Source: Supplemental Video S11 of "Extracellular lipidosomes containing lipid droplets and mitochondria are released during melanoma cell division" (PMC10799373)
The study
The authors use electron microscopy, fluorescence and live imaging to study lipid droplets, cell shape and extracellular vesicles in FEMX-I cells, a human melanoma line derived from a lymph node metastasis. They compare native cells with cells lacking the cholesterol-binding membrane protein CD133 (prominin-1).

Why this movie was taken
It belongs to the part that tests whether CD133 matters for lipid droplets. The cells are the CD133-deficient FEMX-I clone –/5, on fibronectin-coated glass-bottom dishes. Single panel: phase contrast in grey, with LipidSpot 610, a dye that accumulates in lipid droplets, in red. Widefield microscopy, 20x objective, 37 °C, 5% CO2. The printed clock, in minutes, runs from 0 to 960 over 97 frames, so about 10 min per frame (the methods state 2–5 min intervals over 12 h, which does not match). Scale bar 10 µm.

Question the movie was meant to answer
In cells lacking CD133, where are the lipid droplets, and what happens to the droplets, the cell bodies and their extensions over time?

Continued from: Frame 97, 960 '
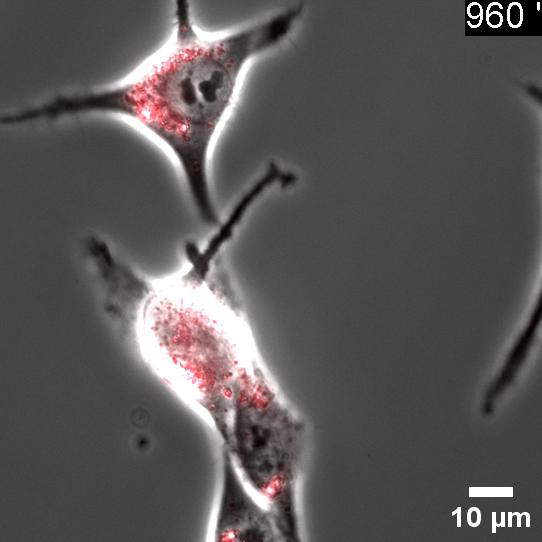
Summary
CD133-deficient melanoma cells store neutral lipid in LipidSpot-positive droplets while migrating by protrusion, adhesion and contraction. At 0 minutes, two spindle-shaped cells hold droplets mainly at their nuclear poles. As they flatten and repolarise (20–390), droplets spread around the nucleus, gather at the bases of new arms, and return to polar clusters when the spindle shape returns (310). Nuclear movement, cell shape, microtubule transport and cytoplasmic flow could all contribute; the movie does not separate them.

The larger cell rounds by 440 and divides at 460–490. A flat cell rounds by 540 and shows two lobes at 590, and the smaller cell rounds by 650 and shows two lobes at 690. Droplets are visible in both halves each time. The daughters that stay in view respread within 10–30 minutes and rebuild perinuclear clusters. One daughter of the first division then migrates, repolarises and reverses direction (620–870), its droplets keeping pace with the nucleus. By 960, an upper cell has four nearly droplet-free arms and a droplet crescent beside its nucleus, while a lower cell has contracted into a thick body.

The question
Without CD133, droplets remain mainly perinuclear (0, 290, 740, 960), follow nuclei, disperse and regroup, and pass to daughters (490). Few enter most extensions, although one process carried a droplet string that packed and loosened (460–500). Cell bodies alternate between spindle, multi-armed and mitotic round forms; extensions grow, branch, retract and regrow.

The droplets' position is the difference from native cells. In the study's native-cell movie (Video S1), droplets sit at the cell tips: in the cell views sampled, over 95% of LipidSpot signal lay more than 20 µm from the nucleus centre, against under 10% here. This agrees with the reported shift of droplets from extremities to the perinuclear region when CD133 is silenced (PMC11776279). CD133 is therefore not required for storing, moving or inheriting droplets, but its loss goes with their absence from the tips. A few cells of one clone cannot prove the cause, and halos and overlap prevent judging droplet number, size or transfer.

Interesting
1. Droplets packed reversibly in one retracting process (460–500). This could reflect compression, or transport stalled by altered microtubules. The packing is clear in one cell; its cause is uncertain. Tracking droplets with labelled microtubules, with and without mild nocodazole, could test this.

2. The first dividing pair moved roughly along a persistent side fibre (470–500). Its axis turned toward the fibre by 490, then swung about 50° away by 500. Old adhesions might guide movement and separation more than final orientation. This is one event. Laser-cutting fibres, or dividing cells on fibronectin micropatterns, would test it.

3. One rounding cell left a knob about 2 µm wide, without visible LipidSpot signal, which stayed attached from 440 to 960 although another cell's front touched it (790–840). Native cells shed 2–6 µm vesicles containing droplets at rounding (PMC11776279), so this may be the same kind of vesicle without droplets. I am sure the knob persists, less sure of its identity. Membrane labelling, tetraspanin-4 to test for a migrasome, and correlative electron microscopy could identify it.

